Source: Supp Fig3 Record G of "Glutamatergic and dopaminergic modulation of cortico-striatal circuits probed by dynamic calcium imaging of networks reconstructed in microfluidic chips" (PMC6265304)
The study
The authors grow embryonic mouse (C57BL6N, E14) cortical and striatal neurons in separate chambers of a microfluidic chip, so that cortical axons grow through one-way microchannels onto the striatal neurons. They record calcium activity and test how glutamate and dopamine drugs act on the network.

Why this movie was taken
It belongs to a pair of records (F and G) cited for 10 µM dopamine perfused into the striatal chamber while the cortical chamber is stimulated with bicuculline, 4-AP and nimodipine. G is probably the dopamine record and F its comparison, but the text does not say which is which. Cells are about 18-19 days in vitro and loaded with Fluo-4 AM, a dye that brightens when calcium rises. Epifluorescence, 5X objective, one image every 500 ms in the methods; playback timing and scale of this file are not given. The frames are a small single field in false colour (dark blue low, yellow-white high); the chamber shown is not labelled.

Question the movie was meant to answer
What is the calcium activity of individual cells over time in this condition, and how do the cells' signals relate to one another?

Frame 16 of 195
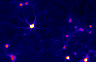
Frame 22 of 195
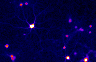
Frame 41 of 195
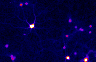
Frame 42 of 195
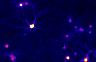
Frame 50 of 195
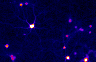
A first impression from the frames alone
Calcium clearance slows burst after burst in one cell, at nearly the same peak. The isolated cell reaches a similar top level in each burst but stays bright longer each time. It is low by frame 34 after burst 1, still clearly raised at 122-124 after burst 5, at 167-172 after burst 7, and at 195 after burst 8. The notes put its decay time at about 2 s early and about 7 s late, assuming 500 ms per frame. The upper cluster cell and the neighbour of the soma above the large neuron do not slow, so field-wide bleaching, focus or temperature drift is an unlikely cause. The notes report that this cell keeps a decay near 2 s throughout record F. Possible causes (inference) are low-rate firing that outlasts the burst, weaker PMCA/NCX/SERCA extrusion, mitochondrial release, or a drug acting on cells with a particular receptor. The constant peak does not exclude a heavier calcium load if Fluo-4 is near saturation.

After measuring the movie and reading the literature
Some striatal cells recover slower after each burst
In a dish of driven striatal neurons, the calcium signal in three of the five cell bodies that could be followed takes longer to fall after each successive burst; similar slowing is seen in a second field before any dopamine was added, so dopamine does not seem to be required, but the cause is untested.

First, what could not be tested: there is no voltage, ATP or sodium measurement, no matched vehicle record, and light cannot be separated from activity. The slowing is seen; its cause is not. One test also failed: reset between records, which I had read as general, occurs in only 1 of 4 slowing cells.

Striatal neurons here receive bursts from drug-stimulated cortical axons. F is before dopamine and G after. In the isolated cell of G, eight bursts reach nearly the same peak (81-88 grey levels), yet half-fall time climbs from 3.7 to 9.6 frames, roughly 2.2 to 6.4 s as a time constant. The display is not saturated, the spot does not move, and burst length or peak does not account for the trend. In F this cell is steady over eleven bursts.

It is not one cell: 3 of 5 measurable cells in G slow. The mid cell slows most, with a growing peak; the top-left is a weak case. Two do not slow. One of these, top-right, did slow in F, where 4 of 10 surveyed spots slow.

Dye saturation with unchanged memoryless clearance would keep the fall between two fixed levels constant. It doubles. In the mid cell, presumed dendrites fall promptly through burst 7 while the soma lingers. That favours slow recovery over extra firing, but in one cell only, and thin dendrites clear faster anyway. Burst 8 shows renewed neuropil activity, so extra firing stays possible.

Dopamine is probably not required. In H, before dopamine, 4 of 8 hand-chosen cells slow at fixed levels while the field pulse does not change; the cleanest goes from 1.9 to 7.1 frames. In I, with dopamine and raclopride, 6 of 6 measurable cells slow, so selectivity fails there and a dopamine contribution is not excluded. B and D show no consistent slowing but are weak tests.

I favour cumulative load on calcium recovery at about 50%. This is inference.

The paper's four figures and the supplement text show peaks, frequency and synchrony, not decay. The nearest paper opened describes 'run out' cells with slow calcium decay after spike bursts in ammonium-driven hippocampal cultures. What remains new is narrow: decay lengthening over about 90 s at a constant peak in striatal cells, clean in one cell in G and one in H. Peak-based synchrony would not register it.

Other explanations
1. Firing that outlasts the burst, about 25%. For: nearly linear late falls; burst 8 shoulders, with neuropil rising again at frames 187-192; dendrite residue rises to 0.22 in burst 8. Against: presumed dendrites of the mid cell fall promptly in bursts 1-7. Not testable for the isolated cell.

2. Light damage or dye toxicity as the main cause, about 12%. Recording was 500 ms per frame for 10 minutes at room temperature. Cannot be separated from cumulative activity. B and D do not show it, but are weak tests.

3. Dopamine as main cause, about 8%. For: the isolated cell slows in G (8 bursts), not F (11 bursts); 6 of 6 measurable cells slow in I, which contains dopamine, against 4 of 8 in H. Against: H, recorded before dopamine, has slowing cells, and I contains a D2/D3 blocker. A contribution, for example through D1, is not excluded.

4. Fluo-4 near saturation with unchanged memoryless clearance, about 3%. It predicts a constant fall time between fixed levels; observed times double. Slow calcium buffers with memory are not excluded.

5. Drift, focus, bleaching or display scaling, about 2% for G. No shift, two of five cells unaffected. Larger for H and I, where block compression distorts pixels (colour-table errors up to 151).

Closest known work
Nearest paper opened: PMC4517767 (passages). Ammonium-driven bursting in hippocampal cultures gives about 5% 'run out' cells with rising calcium and shrinking oscillations; paired voltage recording in such a cell shows slow calcium decay filling the interval after the spike burst, while a typical cell falls fast. Same: some cells in a synchronously bursting culture recover slowly while others do not. Differs: ammonium, hippocampus, thousands of seconds, shrinking amplitude. Left as new: in striatal cells, decay lengthening burst by burst over about 90 s at a constant peak (cleanly in one cell in G, nearly so in one in H).

PMC6769071 (passages opened): glutamate-induced delayed calcium deregulation and reversible secondary elevations in cortical neurons. Same: failing calcium efflux in some neurons. Differs: sustained 100 uM glutamate, no burst-by-burst decay.

PMC13197774 (search abstract only, not opened): loss of the mitochondrial uniporter slows cytosolic clearance; mechanism plausibility only.

A recalled paper on activity-dependent depression of calcium extrusion was searched by title and not found; a lead, not evidence. Literature coverage is limited to ten searches.

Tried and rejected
Rejected: display saturation; dye saturation with memoryless clearance; longer network bursts or shorter gaps in G (isolated cell: rho with burst length 0.06, with preceding gap -0.27); moving or overlapping spot; dopamine as a requirement.

Measurements that went against my reading:
- F: 4 of 10 survey spots slow, including top-right, so G is not unique and the stable cell varies by record.
- H: (97,6) gets faster by the percent measure, rho -0.79, p = 0.0001, with a falling peak; not so at fixed levels (rho -0.20). (81,61), (83,8), (45,11) do not slow significantly.
- H: (45,11) is 'slowing' in the survey (rho 0.65) but not by hand (rho -0.11, 0.27), so survey counts are noisy. (64,30) slows at fixed levels but not in lag behind the field (5 to 5 frames); (74,8) and (24,66) have falling peaks.
- I: 6 of 6 measurable cells slow, against selectivity; field decay and width vary (rho 0.32 and 0.42, not significant).
- Pre-burst level also rises in slow cells of G (isolated 36 to 46, mid 45 to 57), so incomplete return may carry over.
- B and D: decreases outnumber increases.
F frames 188-192 hold a whole-field flash; its burst was left out of the trend in a check but not of the survey in a check.

